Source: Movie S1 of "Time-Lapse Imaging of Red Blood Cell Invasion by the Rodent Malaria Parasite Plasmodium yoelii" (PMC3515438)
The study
The authors set up live imaging of the blood stage of the rodent malaria parasite P. yoelii, to follow its merozoites (the free forms that enter red blood cells) and compare their timing and behaviour with those of the human parasite P. falciparum.

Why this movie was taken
It is the basic recording for the lethal, fast-growing line 17XL. Blood from infected CBA mice (about 5% of red cells infected) was diluted to 0.25% red cells in culture medium and filmed in a chamber slide at 37°C, within an hour of bleeding. Single panel, differential interference contrast with a 60x oil objective; there is no fluorescent marker, so grey levels show optical relief only. No drug or antibody is described. Images were captured every 0.1 s, but the file may not keep every image. A clock in seconds is printed in the last frame (467 sec) but not in the first; its zero point is not stated in the caption. No scale bar is visible in the two frames checked.

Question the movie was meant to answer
How do the parasites and the red blood cells look and behave over the recording, and when does any change occur?

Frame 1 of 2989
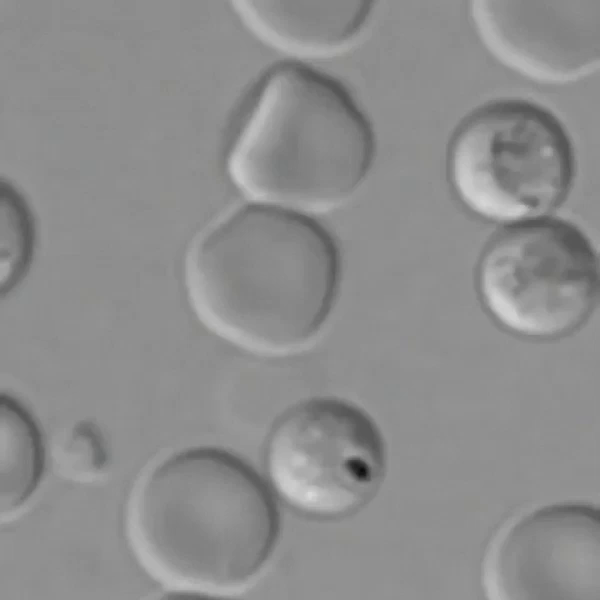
This is mouse blood carrying *P. yoelii* 17XL, in which the parasite lives inside red cells, digests haemoglobin and divides into merozoites. It locks the toxic haem left over into haemozoin crystals. Known from other work, the mature schizont ruptures its vacuole and host membrane, and freed merozoites must attach to a new red cell, turn their apical end toward it and push in using actin-myosin force, often while the host membrane deforms. The recording asks when such steps occur here and how the red cells respond.

For now the parasites are still enclosed. The cell at lower centre is probably a late schizont: its host is rounded into a tight sphere, its interior is lumpy, and its pigment has gathered into one dense, eccentric clump, as happens when division nears completion. Individual merozoites cannot be resolved. Two touching infected cells at the right are also rounded with coarse contents but lack such a compact clump, so they may be younger or differently oriented. The smooth, wider cells look uninfected; one beside the schizont is a ready target. The angular outline of one upper cell probably reflects folding or contact, as no merozoite is seen on it. The small body at left could be a platelet or cell fragment.

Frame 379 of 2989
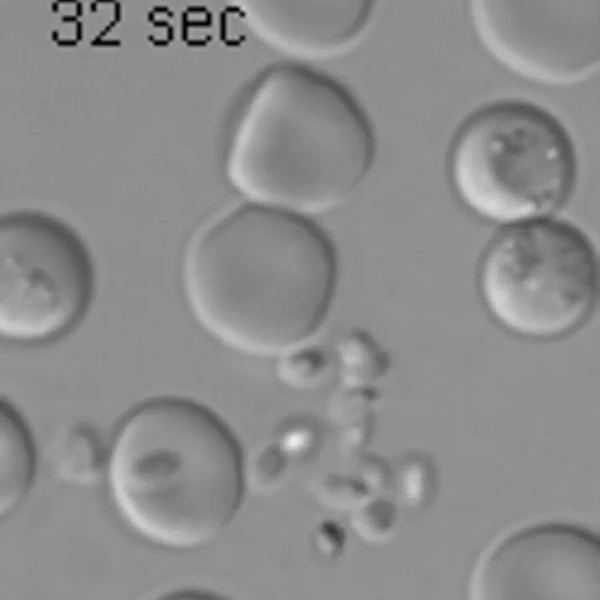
The late schizont has ruptured, supporting the earlier staging: the intact sphere gives way to a spray of merozoites within about a second, and the printed clock's zero marks this egress. In related parasites, a calcium- and PKG-driven protease cascade breaks the vacuole and then the host membrane; an explosive burst fits, although the molecules are not seen. The haemozoin clump is left behind as waste among roughly a dozen merozoites.

In the first 10 s many merozoites are narrow and elongated, and one already touches the neighbouring red cell; by 32 s several look shorter and rounder, perhaps as they settle into an invasive form. A merozoite docks on the neighbour's rim at about 20 s and slides onto its face. The cell dimples there at once and narrows to a folded or tilted oval by 25 s, so contact already deforms the host. At 32 s the cell is smooth and round again, with an oval body within its outline. That is probably a merozoite lying flat on the surface; this view cannot exclude entry. Another touches the red cell above without obvious indentation.

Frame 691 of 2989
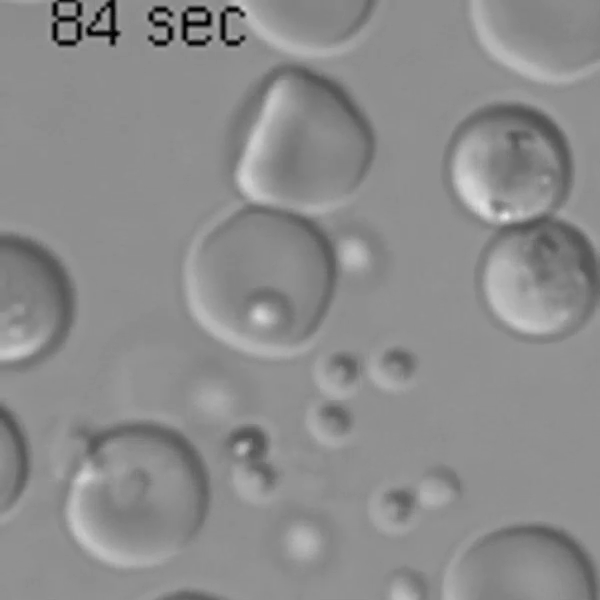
The freed merozoites finish changing shape and move from loose contact to vigorous engagement with host cells. Narrow or oval at 32 s, most are nearly spherical by 58–66 s, strengthening the earlier suggestion of rounding. This probably reflects loss of the schizont-packed shape and surface or cytoskeletal remodelling, perhaps alongside secretion of invasion proteins, none of which is visible here.

The red cell above receives a merozoite at its edge at 58 s. By 66 s its membrane is puckered at two contact sites, and by 75 s it is smooth again. Such brief deformation fits parasite motor force pulling on adhesins, with the elastic host skeleton restoring the outline. One merozoite then overlies the cell, while another stays beside it; entry is not shown.

The lower neighbour keeps its oval body for over 50 s while changing shape and probably tilting, so attachment is firm. The body's fainter, ring-like outline at 84 s could mean entry, but focus or cell rotation could also explain it. Most merozoites remain free.

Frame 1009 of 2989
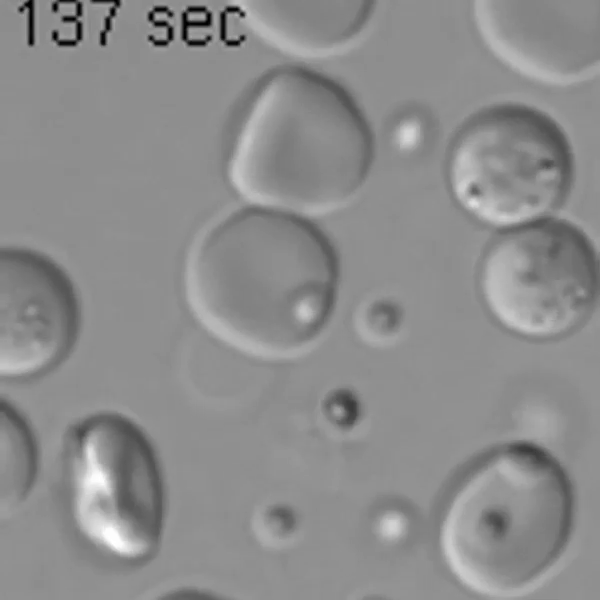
Attached merozoites now repeatedly deform their host cells, but completed entry is still not demonstrated. The lower-left red cell folds sharply along a long crease centred on its merozoite at 84–86 s and reopens by about 88 s. Parasite motor force pulling on the elastic skeleton probably drives this, because the merozoite sits exactly in the crease. Its pale, ring-like form then becomes a compact, dark sphere again by 105–110 s, so the ring at 84 s was weak evidence for entry. The cell narrows and recovers twice more and is strongly folded by 137 s, although tilting may exaggerate the narrowing. A notch in its rim faces the small platelet-like body seen before egress, so this attachment is not a merozoite's.

A second host, at lower right, is engaged by two merozoites. One docks at its upper rim at 100 s and stays outside. Another slides from its left rim onto its face at about 103 s; the cell buckles at once, smooths by 110 s, buckles again at 128–131 s and is still dented at 137 s. By contrast, the upper host stays nearly smooth while a merozoite, probably the same one, moves from its face to its rim and back. That suggests weak or reversible attachment. The two older infected cells remain intact.

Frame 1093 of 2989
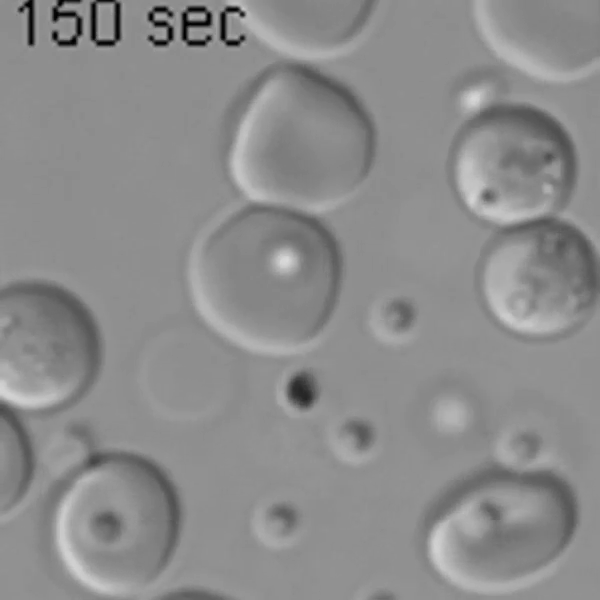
The two attached hosts deform and recover out of step, so each is probably responding to its own merozoites rather than to a shared disturbance. The lower-left red cell stays folded to about 142 s, opens abruptly by 144 s and is nearly round by 150 s, as its elastic skeleton would allow once pulling eases. One merozoite remains centred within its outline; the body at its rim is the platelet-like fragment, to which the cell seems stuck. The lower-right cell instead stays folded between 141 and 147 s, then reopens but stays dented, with one merozoite at that edge and another body over its face. Tilting may add to both changes, and neither shows a merozoite passing inward.

Elsewhere, contact alone does not cause buckling. The upper host stays smooth as its merozoite wanders from rim to centre, while a free merozoite brushes two red cells before reaching an older infected cell, without obvious deformation. The pigment separates from an overlapping merozoite and tumbles independently, consistent with inert waste.

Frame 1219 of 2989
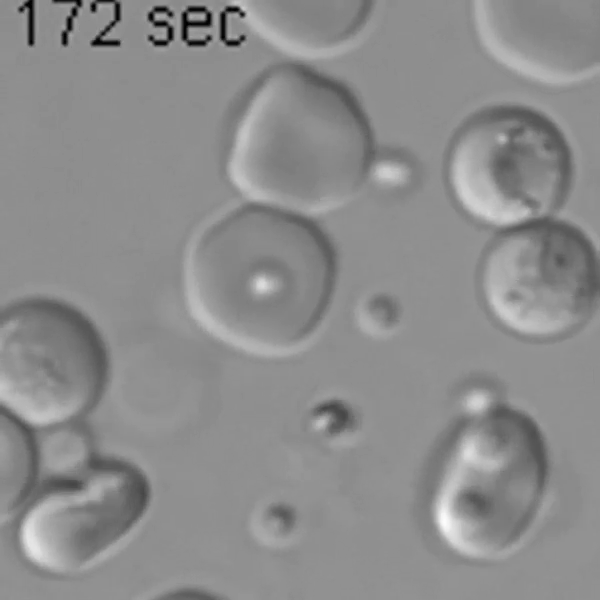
The lower-right red cell seems to take in a merozoite, but it is probably only turning over. The merozoite perched outside its rim at 150 s becomes a bump at the edge by 154–158 s, lies mostly within the outline by 164 s and is a rounded body farther inward by 172 s. Over the last few seconds the earlier body on the same face shifts by about the same distance in the same direction, toward the opposite rim. A cell rolling with both parasites stuck to its surface would carry them together, whereas entry would move only one. Actin-myosin-driven entry through a tight junction therefore cannot be read from this inward step. A free merozoite docks at the same edge by 164 s, so one host can attract several parasites.

The lower-left host stays fairly round until 164 s, then narrows and folds sharply by 172 s. Its merozoite lies where the folds gather, while its rim stays attached to the larger, smoother platelet-like body, which may hold it as it twists.

Weak attachment also continues: a merozoite leaves the older infected cell for an uninfected neighbour, while another apparently crosses between two touching red cells and returns, without buckling either.

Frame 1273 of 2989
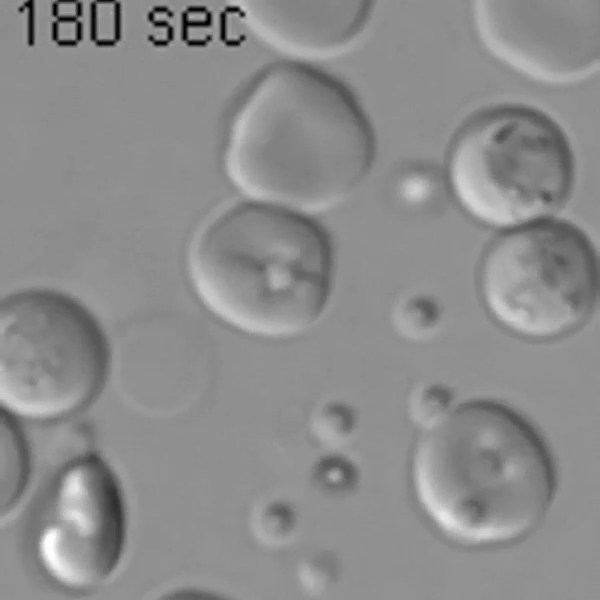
The central red cell, earlier called the upper host, now responds strongly to its merozoite. The parasite slides from the centre toward one side on a smooth surface until 178 s. By 179 s creases radiate from it across the cell, and they persist at 180 s. The merozoite has probably changed from loose contact to firm adhesion and is pulling on the membrane skeleton with its actin-myosin motor. The earlier reading of weak attachment therefore no longer holds, though entry is not shown.

The lower-right cell opens by 174–176 s, narrows slightly and rounds again, with two distinct bodies within its outline. Both keep shifting toward the same rim, and by 180 s the first to arrive is close to it while the second has reached the centre. Two parasites carried on a turning surface would do this. A third merozoite stays at the rim without crossing.

The lower-left cell stays tightly folded and narrows further, so its strain, perhaps with tilting, is sustained. Another merozoite leaves the uppermost neighbour, touches an older infected cell at 178 s and separates, without deforming either. The faint ring beside the left infected cell is probably a haemoglobin-depleted red cell ghost. A similar ring lay beside the schizont before egress, so it need not be the ruptured host's membrane.

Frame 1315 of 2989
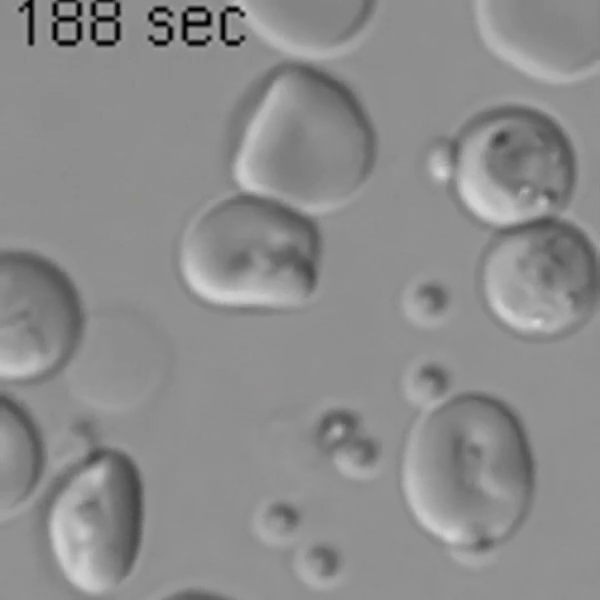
The central red cell stays under strain rather than recovering, which supports firm adhesion. Its creases deepen around the attached merozoite, the outline turns angular by 183–186 s, and by 188 s it is squared off with a fold reaching the rim. Parasite motor force pulling on the membrane skeleton probably sustains this; the merozoite is becoming hard to separate from the folds, so entry cannot be judged.

The lower-right host shows that its first merozoite was never inside. That body, on the face since about 105 s, reaches the rim by 182 s and bulges outside it by 183 s, staying pinched against a dark notch. The second body, which came inward over the opposite rim, now lies centrally, and brief creases around it at 181 s become a lasting fold from 184 s. Membrane gathering around this merozoite suggests it is still pulling from the surface, so its earlier inward movement was probably the cell's rolling.

The lower-left host partly unfolds by 182 s, so its membrane retains elasticity, but it stays narrow. A wandering merozoite re-docks on the older infected cell by 188 s without deforming it.

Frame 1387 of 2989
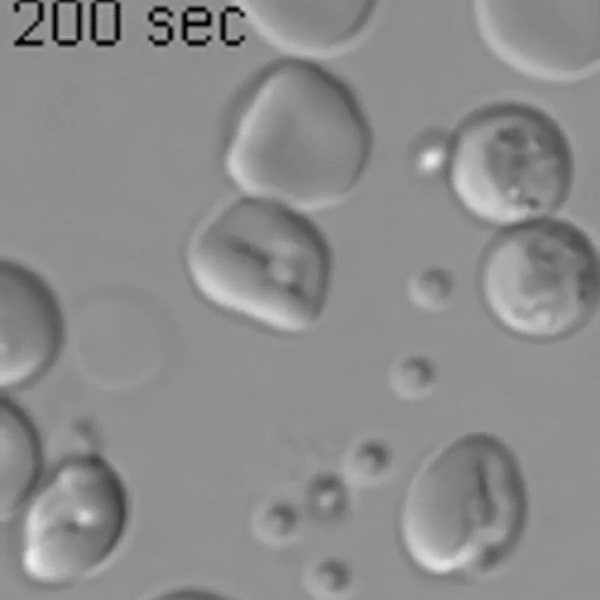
All three engaged hosts are still being deformed 200 s after egress, so merozoites keep working on the membrane without a confirmed entry. In the central red cell, creases meet at the attached merozoite in a star by 192 s, then resolve into one long oblique groove ending near it, with a pointed corner on the outline. Renewed motor pulling from a firm attachment site probably redirects the strain.

The lower-right host smooths partly at 192–194 s, then folds lengthwise by 198 s. The merozoite that bulged from its rim now sits largely within the notch where this fold ends. Wrapping by the buckled membrane fits as well as entry. As this cell shifts away, another merozoite loses contact by 192 s, showing weak adhesion.

The lower-left host swings and shortens by 195 s, then broadens by 200 s, while a thin strand still links it to the small outside body. The strand may tether it, so tilting probably contributes to its apparent narrowing. The older infected cell's merozoite remains at the rim, without indenting it.

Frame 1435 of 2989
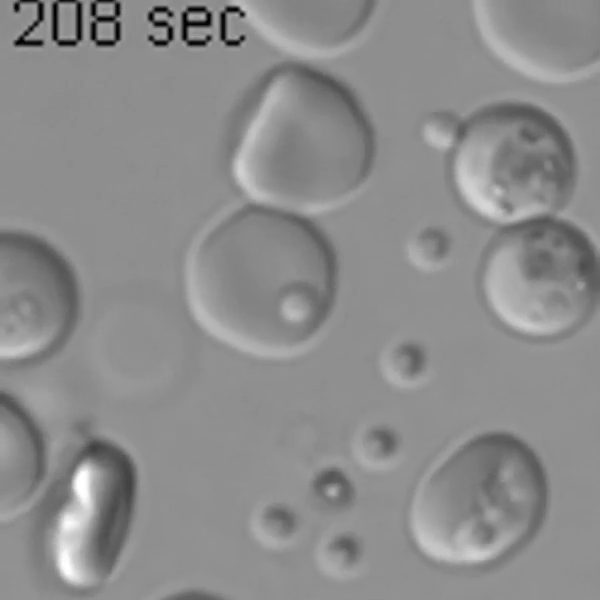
The central red cell now recovers. It stays creased around its merozoite until 202 s, reopens by 204–205 s and is smooth and rounded by 206 s, about 27 s after the creases first appeared. Pulling has probably stopped, letting the spectrin skeleton restore the outline. The merozoite reappears as an intact sphere and shifts toward the rim by 208 s. Relaxation could follow either release or completed entry, but this mobile body still resembles the free merozoites, so an external position remains plausible.

The lower-right host opens more gradually. Its long fold breaks into irregular lumps and the rim notch smooths out, leaving the formerly pinched merozoite as a round body inside the outline. This revives the possibility of entry, though the parasite could have slid onto the face.

The lower-left host broadens by 206 s, then is abruptly narrow and indented at 208 s, probably through turning edge-on as well as folding, still linked to its small outside body. The older infected cell's merozoite only moves along the rim, without deforming it.

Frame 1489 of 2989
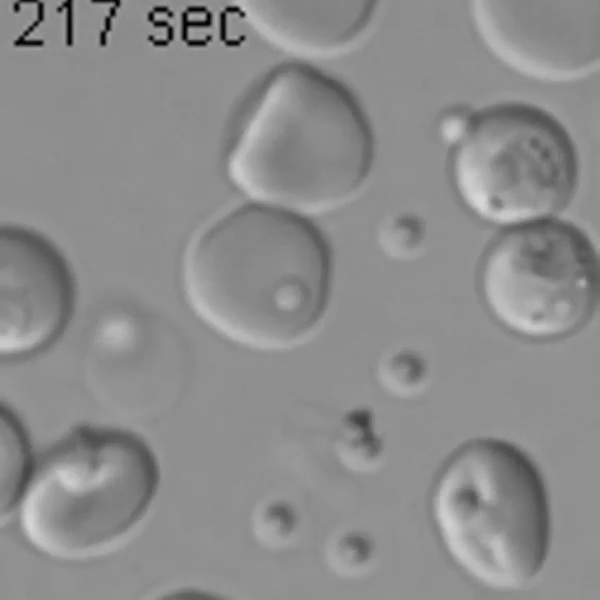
The hosts keep relaxing and refolding without a clear entry. The lower-left red cell opens from its narrow, folded form at 208 s to a broad oval at 217 s. Its long crease shrinks to a local pit beneath the point where its rim is stuck to the platelet-like body, so that tether may shape the pit. Beside it the merozoite reappears as a pale, rounded body, still within the outline. Part of this opening is probably the cell turning face-on. Another pale, out-of-focus body, probably a free merozoite, drifts in and over the neighbouring ghost-like ring while the tethered body is still in place.

The central cell stays smooth while its merozoite hardly moves and becomes gradually fainter. That fits settling on the surface or the start of entry, though focus could explain it too. The lower-right host rounds by 214 s, then narrows again around a deep pit by 217 s, so its recovery was temporary.

A free merozoite touches the older infected pair at 210 s and leaves within seconds, while another stays at the rim; neither indents its host. The haemozoin meets and overlaps a free merozoite, probably by passive drift.

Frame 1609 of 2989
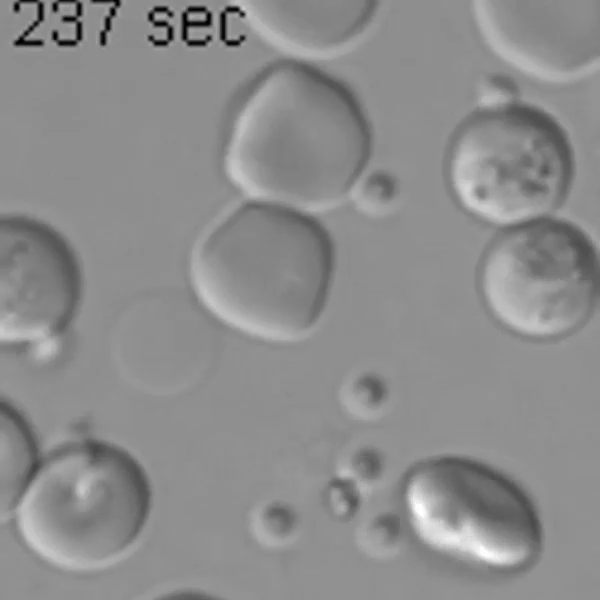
The central red cell now probably takes in its merozoite, seen end-on. The parasite's profile stays clear until about 218 s, then shrinks in place to a faint ring by 220 s and a speck by 223–225 s, with no body seen leaving the rim. The host is relaxed during this fading, as in *P. falciparum*, where internalisation takes about 10 s (PMC4344246). Slipping beneath the cell or out of focus would look similar, so the crossing is inferred. The host becomes angular as the body fades and stays so, probably from renewed membrane tension.

The lower-right host opens abruptly by 220 s, showing two distinct merozoites that draw together by 224 s. Their mobility and unchanged relief favour surface attachment. From about 227 s the cell narrows again into a strained or tilted oblong that hides them.

The lower-left host narrows briefly at 227 s, then rounds. Its pale, ring-like merozoite loses its outline between 225 and 231 s and is not found afterwards, leaving a groove and pit beneath the platelet-like body. Entry, a hidden position or merging with the fold could each explain this. The free body that drifted over the ghost docks on the left infected cell by 234 s. A free merozoite reaches the uppermost neighbour by 237 s without visible deformation.

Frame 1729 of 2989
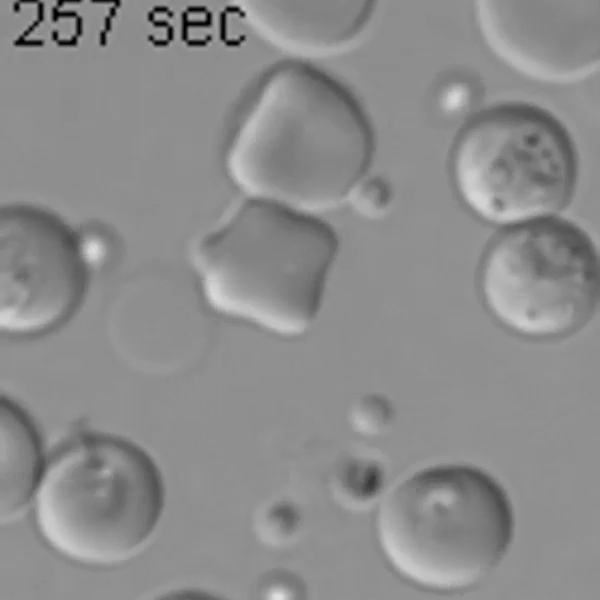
The central red cell has probably been invaded and is now becoming an echinocyte, a spiky red cell. It stays angular until 250 s, its edges turn concave by 252–254 s and blunt projections stand out by 257 s, with only a faint speck where the merozoite was. Unlike the earlier creases, this change spreads around the whole outline, with no merozoite pulling visibly at the rim. It starts nearly 30 s after the merozoite's profile vanished; in *P. falciparum*, crenation begins on average 31–38 s after internalisation ends (PMC4344246). The matching delay supports entry, but does not prove it, because crenation there can also follow attempts in which entry is blocked.

The lower-right host springs open between 240 and 244 s but does not regain its broad disc. It is now a compact, evenly rounded cell with an outline about a quarter smaller than at 223 s, so it has become more spherical, perhaps by losing or tucking in membrane. Its bodies lose relief by 257 s, consistent with entry, though focus matters. The lower-left host likewise stays compact and round, with a persistent pit.

The uppermost neighbour folds briefly at 247–250 s on the side away from its rim merozoite, so the cause is uncertain. One merozoite leaves the older infected cell, while another travels around the left infected cell; neither indents its host.

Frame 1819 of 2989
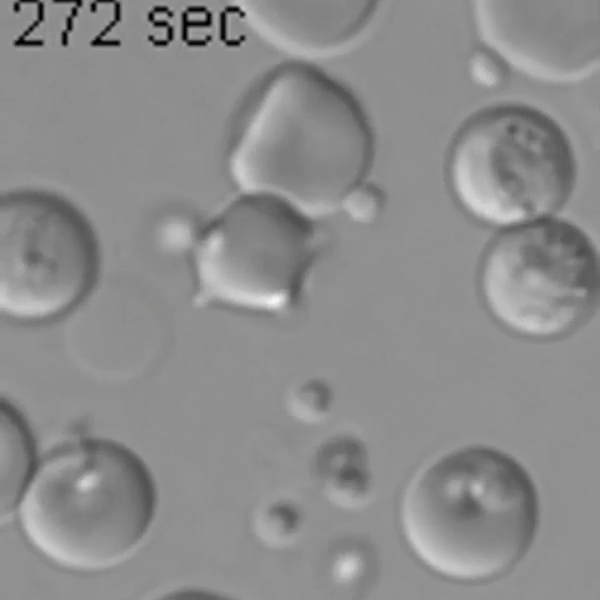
The central red cell's crenation advances from a blunt star to a more compact body with narrow spikes. Its projections sharpen by 262–265 s, then the body between them rounds and looks smaller in outline by 267–272 s. This fits continuing dehydration and imbalance of the membrane skeleton, as in echinocytes after *P. falciparum* invasion, so invasion remains the likeliest cause even though no internal parasite is resolved. The merozoite at the left infected cell detaches by 262 s and reaches one of these spikes by 267–272 s, too late to have triggered the change.

The lower-right host stays round, but two bodies become distinct again beside a dark pit by 270–272 s. Their fading at 257 s was therefore poor evidence for entry; surface attachment and entry both remain possible.

The uppermost neighbour narrows at 262–265 s and rebounds by 267–270 s, again with a merozoite at its rim and no spikes, so this is elastic deformation or tilting rather than crenation. The lower-left host keeps its local pit. Another merozoite crosses the older infected cell and settles beside an uninfected cell without deforming either.

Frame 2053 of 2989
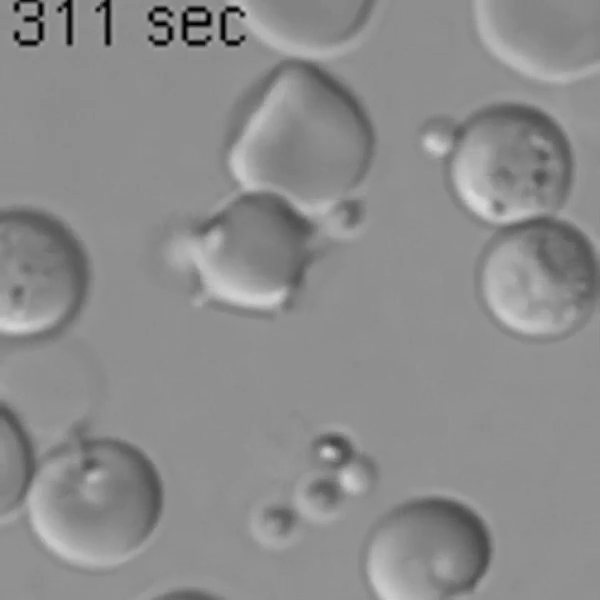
The central red cell's crenation has reached a plateau. Its compact body and short spikes persist to 311 s without shrinking further or rounding up, so the loss of volume and membrane imbalance have probably levelled off. A merozoite leaves its side by 278 s and wanders past its spikes without firm attachment.

The lower-right host now shows that at least one parasite is still outside. As the cell, now nearly spherical, probably rolls, the attachment site moves from the face to the top rim at 285 s, then around to the right, where a pale body projects beyond a dark notch at 298 s. The tight coupling fits firm adhesion or stalled entry. A pale spot just inside the notch could be a second parasite or the dented membrane itself.

The lower-left host stays round and keeps its pit, but the outside body it faces is the platelet-like fragment that was there before egress. The pit therefore says nothing firm about merozoite adhesion, and no merozoite is now resolved on this cell. Another merozoite reaches an older infected cell by 285 s and moves along its rim without indenting it. Several merozoites remain unattached more than five minutes after egress, gathering loosely around the haemozoin.

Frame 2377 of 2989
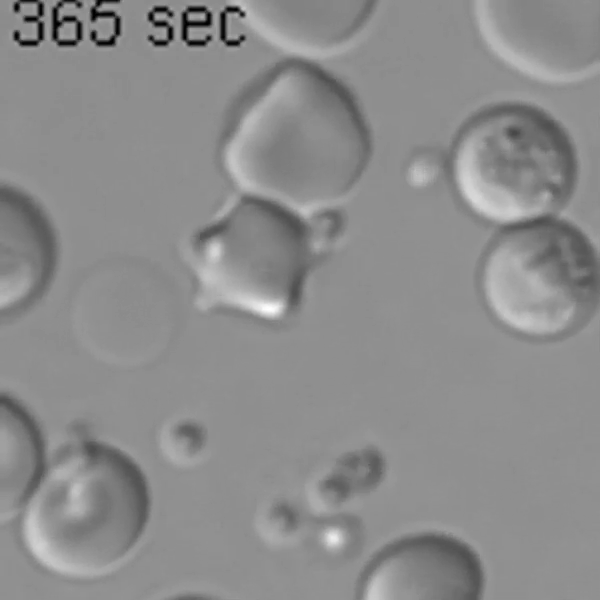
The central red cell remains crenated, and from 347 to 365 s its corners broaden and the edges between them hollow slightly. Its membrane is therefore still adjusting within the earlier plateau, with no return to a smooth disc. A merozoite stays beside its right-hand spikes, so a small local contribution is possible, but no new entry is visible.

The lower-right host probably rolls again: its attached body moves from the face to the lower rim and protrudes there by 329–338 s, then is lost from view. This strengthens the case for an external parasite held by firm adhesion. The lower-left host's pit lengthens into a groove from 338 s, and by 365 s a deeper notch faces the platelet-like body. Pulling against that tether or a change of tilt could do this, so it is not evidence that a merozoite is still at work.

Other merozoites still fail to commit. One leaves the crenated cell by 320 s and drifts toward the lower-left host; another repeatedly touches and leaves the older infected cell without deforming it. Pigment grains rearrange inside the older infected cells, but both remain intact.

